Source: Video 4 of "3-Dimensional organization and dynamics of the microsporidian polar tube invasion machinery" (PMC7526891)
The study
The authors use electron microscopy and high-speed light microscopy to study the polar tube of microsporidia, single-celled intracellular parasites. The polar tube is a long, thin infection organelle held coiled inside the dormant spore; it is already known to be ejected on germination and is thought to carry the spore contents into a host cell.

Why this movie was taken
It is the Encephalitozoon hellem example in a set of live recordings of germination in three human-infecting species. Spores purified from Vero cell culture, with no host cells present, are triggered in vitro with a buffer containing salts and 5% hydrogen peroxide, pH 9.5, on a poly-L-lysine-coated slide at 37°C. Imaging is phase contrast with a 60x oil objective; there is no fluorescent marker or dye, so grey levels are optical contrast only. Single panel, after a title card. The methods give 14-50 frames per second for these recordings; a clock in seconds is printed. Scale bar 10 µm.

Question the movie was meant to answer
What can be seen of a spore and its polar tube during germination, and on what timescale?

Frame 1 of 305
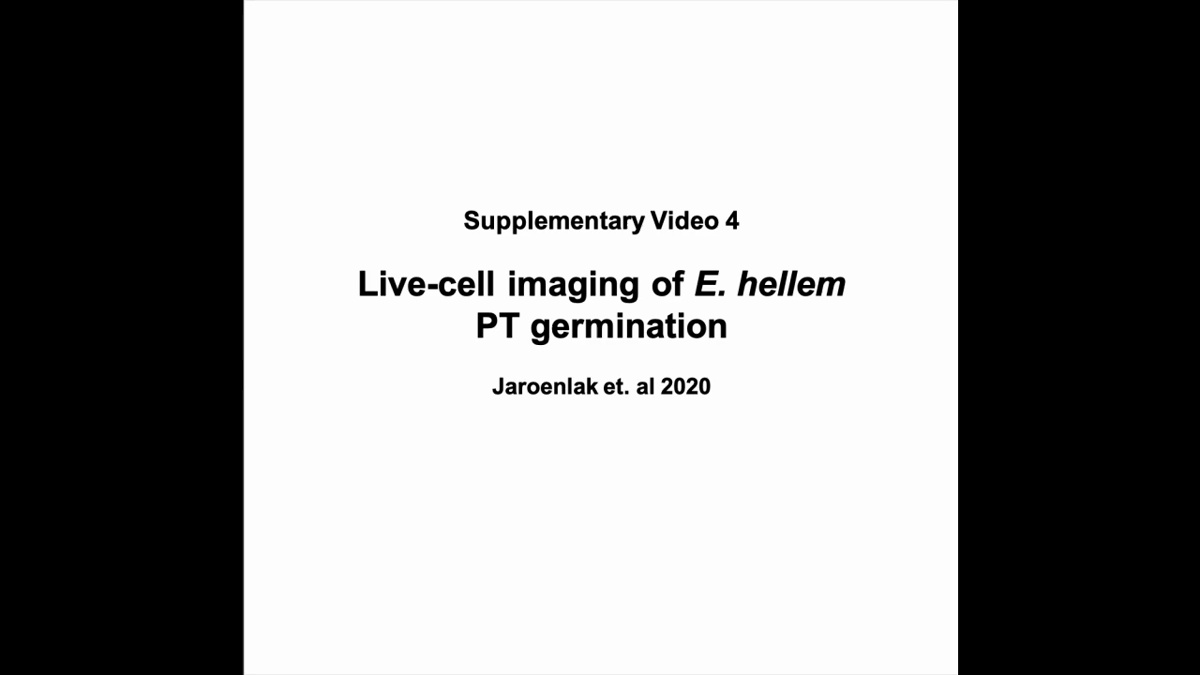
Encephalitozoon hellem survives between hosts as a dormant spore, a walled cell only a couple of micrometres long. Its proteinaceous exospore and chitin-rich endospore enclose the sporoplasm, the infectious nucleus and cytoplasm. From work on microsporidia generally, the polar tube is attached at the spore's anterior end by an anchoring disc, runs back through the lamellar polaroplast and coils around the posterior contents, near a posterior vacuole. A germination trigger is thought to raise osmotic pressure: water enters, the vacuole swells, and the stiff wall confines the pressure until the thin apical wall gives way. The tube then shoots out, probably everting like a glove finger, and the sporoplasm is thought to travel through it into a host cell.

Here alkaline salts with hydrogen peroxide at 37°C replace the natural cue, and no host is present, so the recording isolates the firing machinery itself: how fast the tube emerges, how far it reaches, and what happens to tube and spore as cargo passes. Without a label, phase contrast can report changes in refractive index and shape, but not identify the cargo.

This frame is only the title card, announcing polar tube (PT) germination. No spore is visible, so whether any is dormant, primed or already fired cannot yet be judged.

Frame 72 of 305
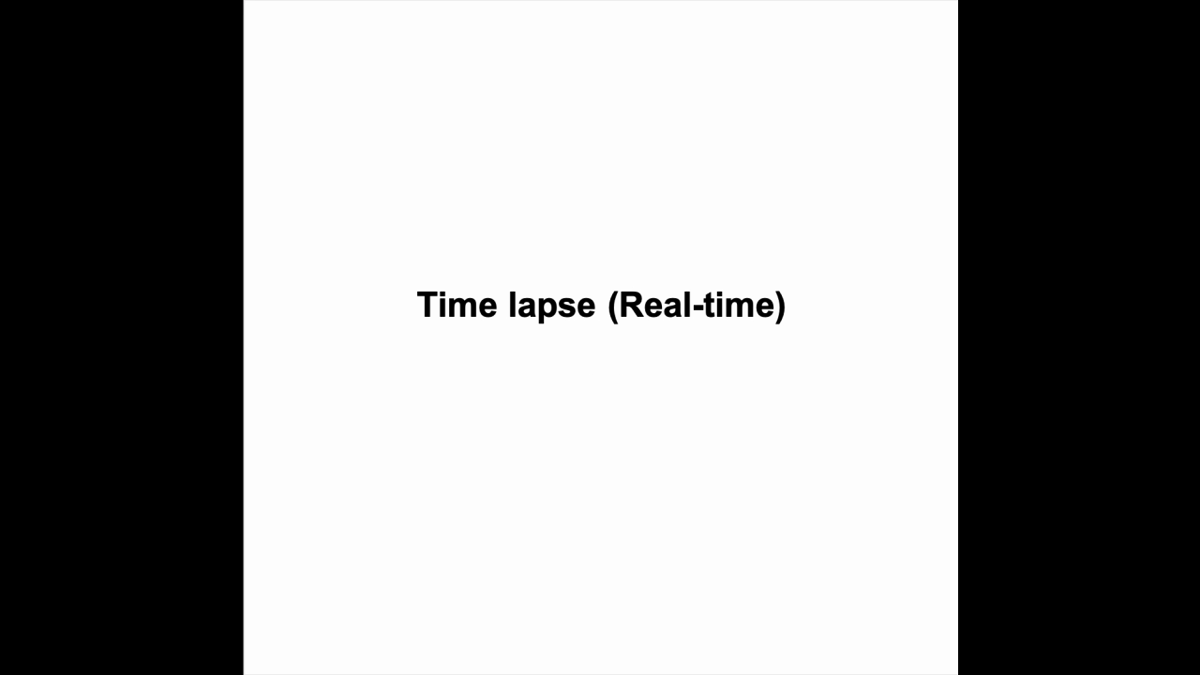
No spore is in view yet, so this interval gives no evidence about germination; a second card only announces that the coming sequence plays in real time. That matters for reading the biology, because the speed at which the polar tube appears on playback should then be close to the speed at which the spore actually fires it, with the printed clock as the check.

In other microsporidia, tube firing is generally reported to finish within about two seconds or less, which is too fast for growth by new protein synthesis and fits the release of a preassembled, coiled tube driven by stored pressure. If E. hellem works the same way, extension should be brief, and any slower changes afterwards, in the spore body or along the tube, would probably reflect cargo transport or the tube settling. The spores' state before firing remains unknown.

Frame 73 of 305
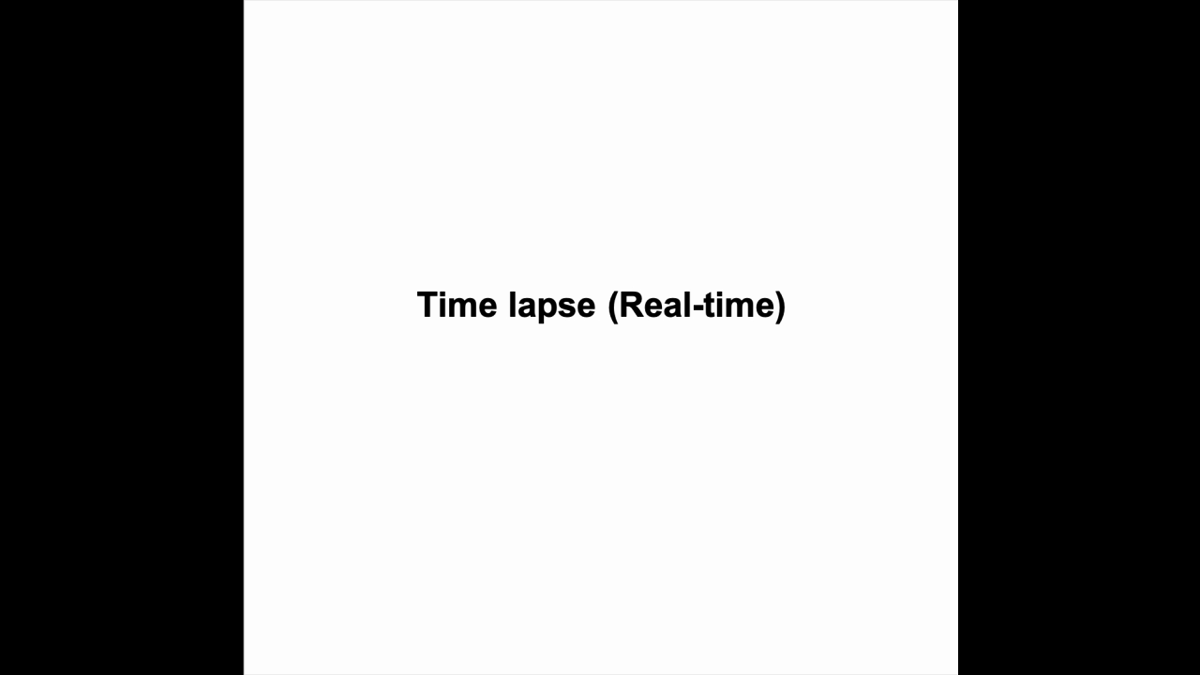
The spores remain out of view: the same real-time card is still showing, so this interval says nothing about whether any E. hellem spore is dormant, swelling or already fired. Nothing in the earlier notes needs correcting.

When the recording begins, the most useful starting evidence will be an intact spore that is still refractile. In microsporidia generally, a dormant spore looks bright in phase contrast because its walled contents are dense, and an emptied one turns dark once those contents have left. If the firing spore keeps its contrast while the tube extends and loses it only later, tube ejection and cargo exit would probably be separable steps; if both change together, they would be closely coupled.

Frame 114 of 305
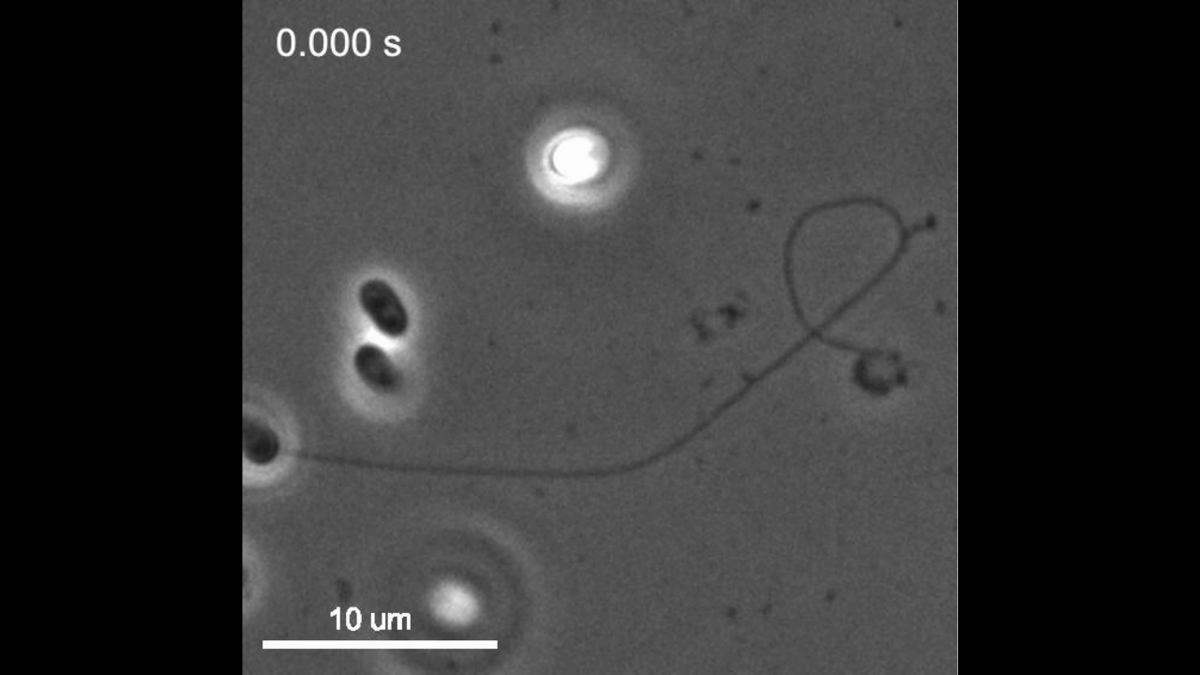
At least one tube has already been fired by the clock's 0.000 s, so its extension was missed. A thin filament runs from the spore cut off at the edge, curves, crosses itself in a loop and ends at a rounded body about 2 µm across. The visible path is roughly 42 µm, many times the length of a spore, which is why the tube must be packed as coils. The terminal body is probably sporoplasm delivered through the tube and held there with no host cell to receive it, although without a label it could be another spore remnant or debris touching the tip.

The spores fall into two optical states. One in-focus spore is intensely refractile, so it is probably dormant and still dense inside; its round outline suggests that it stands nearly upright. The spore at the base of the old tube is dark, and so are the two adjacent oval spores, about 2.5 µm long, that show no tube. In companion recordings of this species and of E. intestinalis, spores are bright before firing and dark afterwards. The pair has therefore probably already fired or otherwise lost its contents' density, with any tube broken off or out of view; it is a poor candidate for germination here.

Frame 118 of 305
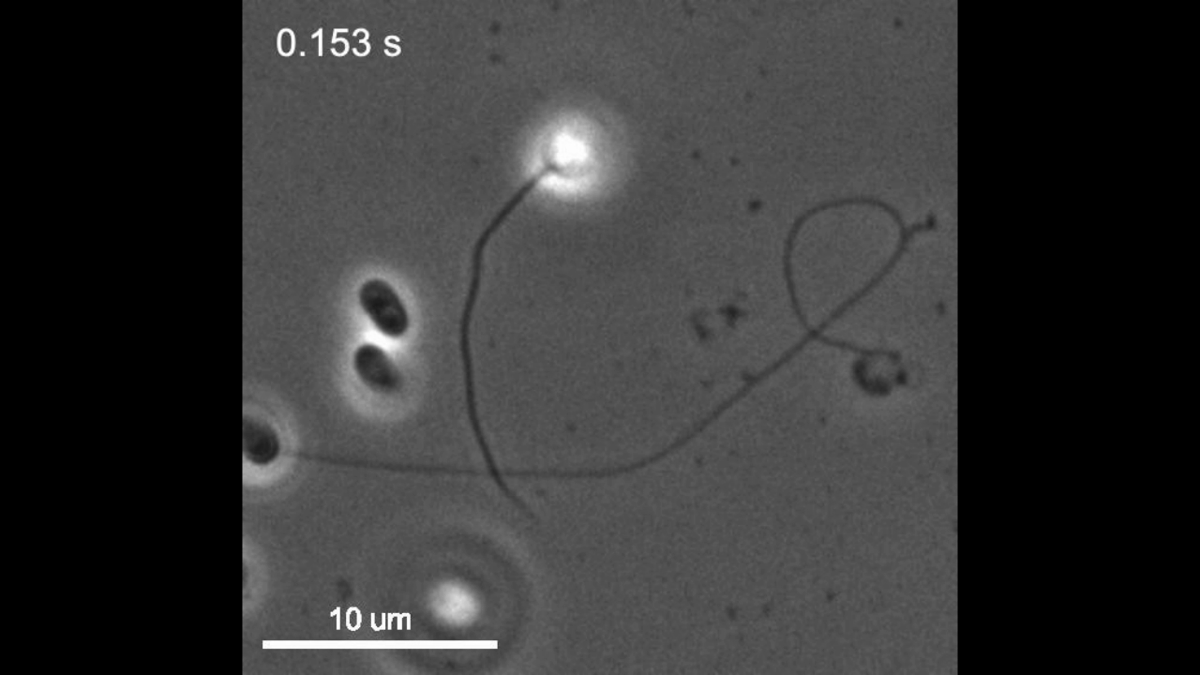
The bright, probably upright spore has just fired: it looks unchanged through 0.102 s, and by 0.153 s about 17 µm of polar tube is out. Emergence within one 51 ms interval means an average tip speed of at least roughly 330 µm/s, which rules out growth by synthesis or polymerisation and fits pressure-driven release of the preassembled coil, probably by eversion. No swelling showed beforehand, so any pressure build-up was either too subtle for this view or already complete.

The tube leaves from a single point, presumably the ruptured apex, and bends along its path, so it is flexible. Its faint end may be the tip still advancing during the exposure, or lying out of focus. The spore's intensely bright core shrinks to less than half its area at the same moment. That is the start of a loss of refractility, as expected if water enters while the coil leaves, though recoil or tilting may add to it.

The new tube is clearly darker than the older fired one, perhaps because it still holds inner tube or cargo. The neighbouring dark pair does not change, but as it is probably already spent it says little about whether firing is synchronous.

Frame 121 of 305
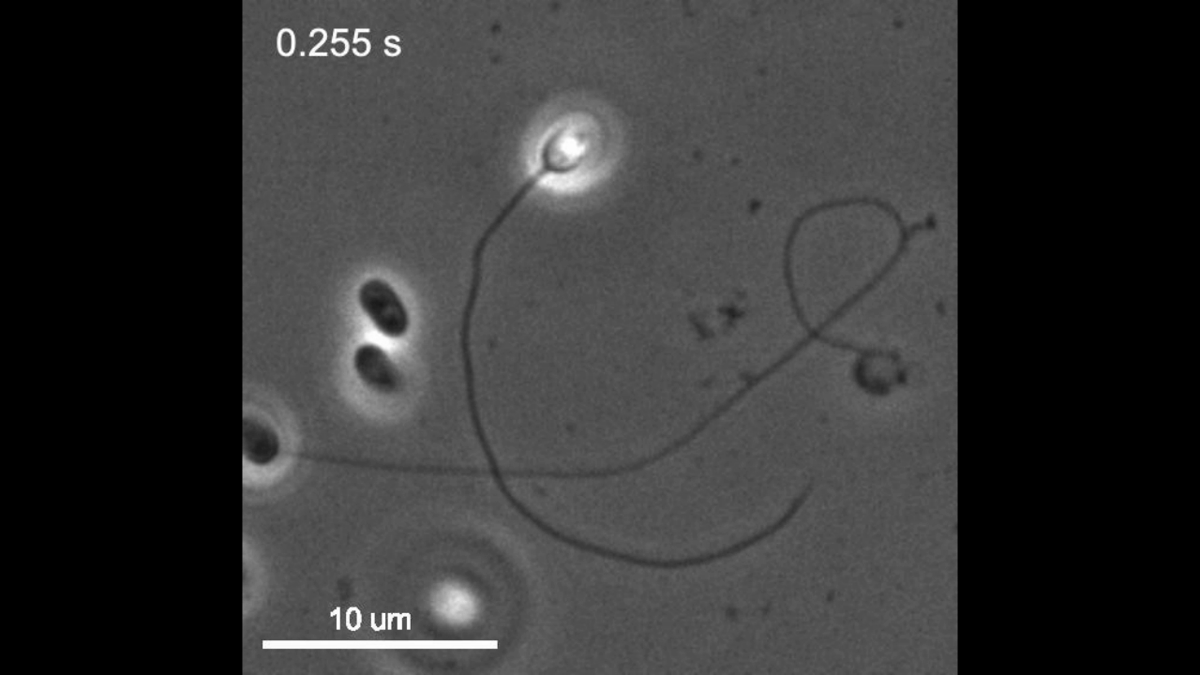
The polar tube is still extending and is probably everting at its tip. Its visible length rises from about 17 to 21 µm by 0.204 s, then to about 30 µm by 0.255 s. These steps correspond to roughly 85 and 180 µm/s, both below the initial burst, so extension has slowed but unevenly. Falling pressure or drag as the coil unpacks could explain this, though a tip moving out of focus would also distort the measured lengths.

The bends near the spore stay in place while new tube appears beyond them. This favours addition at the tip, as in eversion, over a finished tube being pushed out from its base; sliding along a fixed path is not strictly excluded. The distal part shifts slightly and smooths into a broad arc, so the tube remains flexible.

The spore loses refractility step by step as the tube lengthens: its bright core shrinks away from the exit, and an oval outline appears first around the exit point. Water entering and tube leaving would both dilute the contents in this way; tilting may contribute. No sporoplasm has emerged at the tip, so this loss does not mean that cargo has been delivered.

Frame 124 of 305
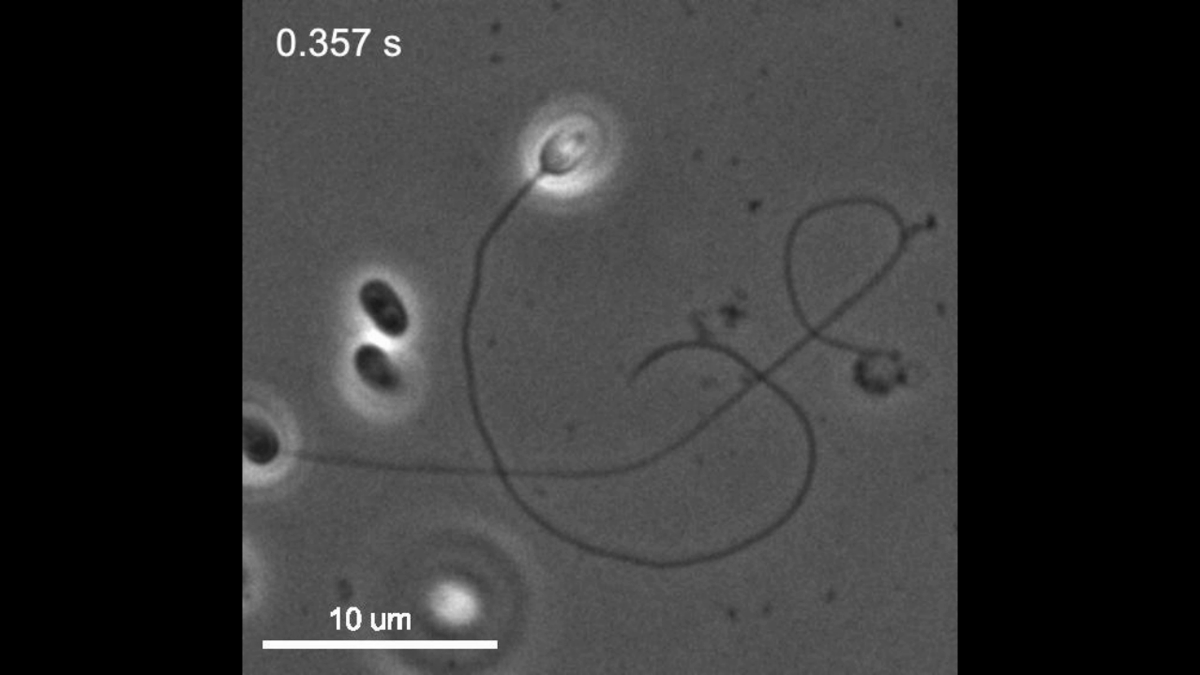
The spore is still extending its polar tube, with no sign yet of stalling. Visible length grows from about 30 to 36 to 41-42 µm by 0.357 s, roughly 110 µm/s in each step, now matching the older fired tube. The earlier jump from 85 to 180 µm/s was therefore probably partly measurement error around a steadier mean.

The new length curls back across the older tube, while the part already laid down scarcely moves, strengthening the case for addition at the tip. The laid-down tube now looks thinner and paler, while the newest stretch stays dark. Eversion could produce this if the inner tube moves forward and leaves a single wall behind, though a focus shift could also do so.

The spore's bright core fades sharply as the tube extends. Coil and perhaps other contents are probably leaving before extension ends, but tilting remains possible. No terminal sporoplasm is visible, and the neighbouring pair remains unchanged.

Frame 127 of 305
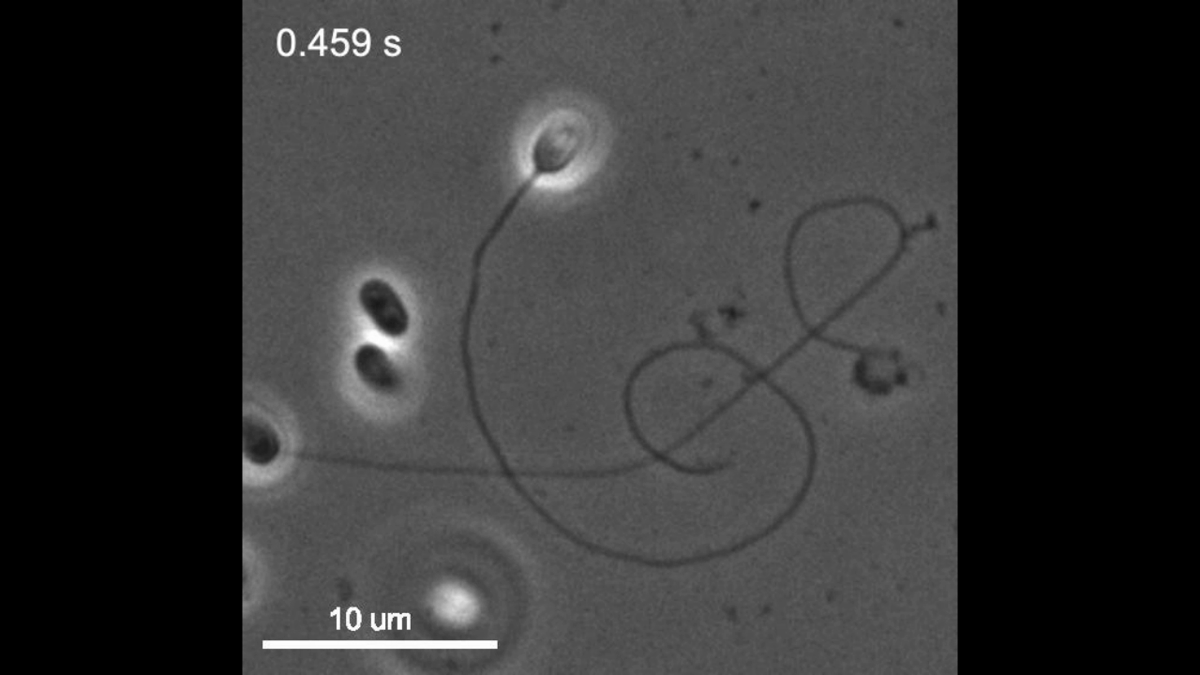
The spore is still extending its polar tube, but more slowly. Visible length rises from about 41 to 48 µm by 0.459 s, averaging roughly 70 µm/s against 110 µm/s before, as expected if the driving pressure is running down or drag grows along the lengthening tube. The tip is faint, so the rate is approximate. The tube now exceeds the older one's visible 42 µm, so matching that length did not mark its endpoint.

New tube again appears only beyond the laid-down path, as eversion predicts. It continues the same turning direction in a tighter curl, perhaps retaining some bend from its packing inside the spore, though surface contact could also steer it.

The spore is going from bright to dark inside. About two-thirds of the brightness it still had over its surroundings disappears in this interval, starting at the exit end, while its oval outline sharpens. It now resembles the spore at the base of the older tube. The sharp outline argues against simple defocus, although the spore shifts slightly and may tilt. No sporoplasm is visible at the tip, so most refractility is lost while the tube is still extending, before any cargo can be seen to arrive.

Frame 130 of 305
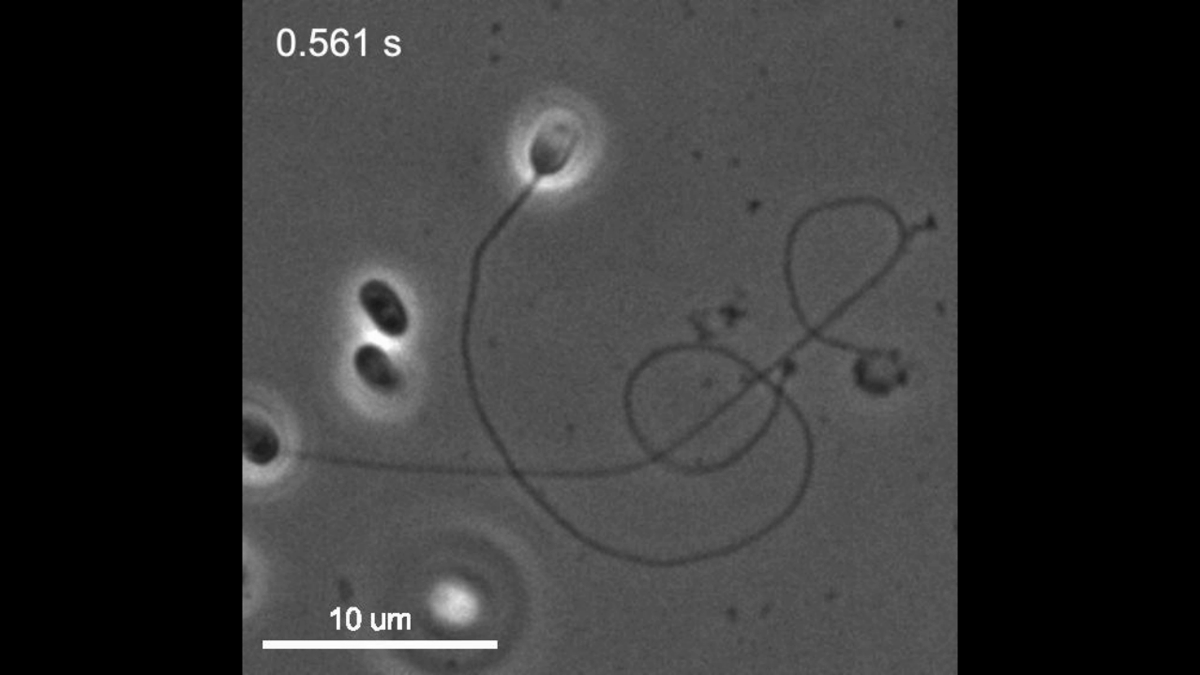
The spore has almost finished extending its polar tube, and something has now appeared at the tip. The tube gains about 3 µm by 0.510 s and 2 µm more by 0.561 s, reaching roughly 53 µm. That is about 55 and then 40 µm/s, continuing the decline expected as driving pressure runs down or the stored coil is used up. The new length continues the curl and crosses the tube's own earlier path.

At 0.561 s a compact dark body about 0.6 µm wide sits at the tip, where none was visible before. It is probably the first sporoplasm or other cargo emerging, although debris or a local focus change cannot be excluded from one frame. Its growth and rounding would support delivery. If it is cargo, exit begins around the end of extension, about 0.41-0.46 s after firing. In E. hellem eversion is reported to take less than half a second (PMC10381864), which fits.

The spore's bright-to-dark change is nearly complete by 0.510 s and then levels off: the exit end is dark and only the rear stays paler. The refractility was thus lost with tube extension, just before the first cargo appears. The paler rear is probably the last remnant of the bright interior, not a sign that contents are draining from that end.

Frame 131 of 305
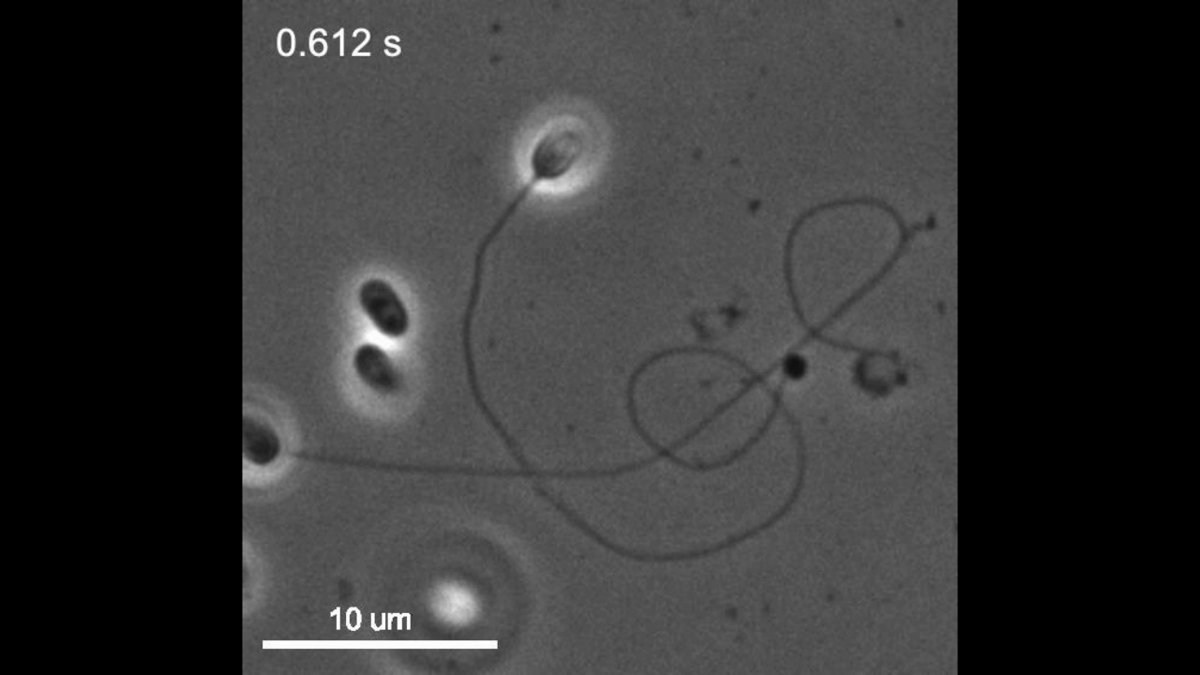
The polar tube is now delivering cargo. The small body at its tip grows from about 0.6 to 1.0 µm across within 51 ms and becomes a smooth, dark sphere, which supports emerging sporoplasm over debris. If both are roughly spherical, volume rises four- to fivefold, to about 0.5 µm³, still well below that of a whole spore, so delivery is probably incomplete. A compact sphere suggests that the material is held together by a membrane or surface tension after squeezing through the narrow tube.

Extension appears to have ended, with the tip almost stationary. Instead, the large arc and the loop draw inward by a few tenths of a micrometre, and the outer arc pales. The tube may be relaxing or shortening slightly as cargo passes, though sideways drift or a focus change could contribute. The spore stays attached, with its interior still uneven. The neighbouring pair remains unchanged.

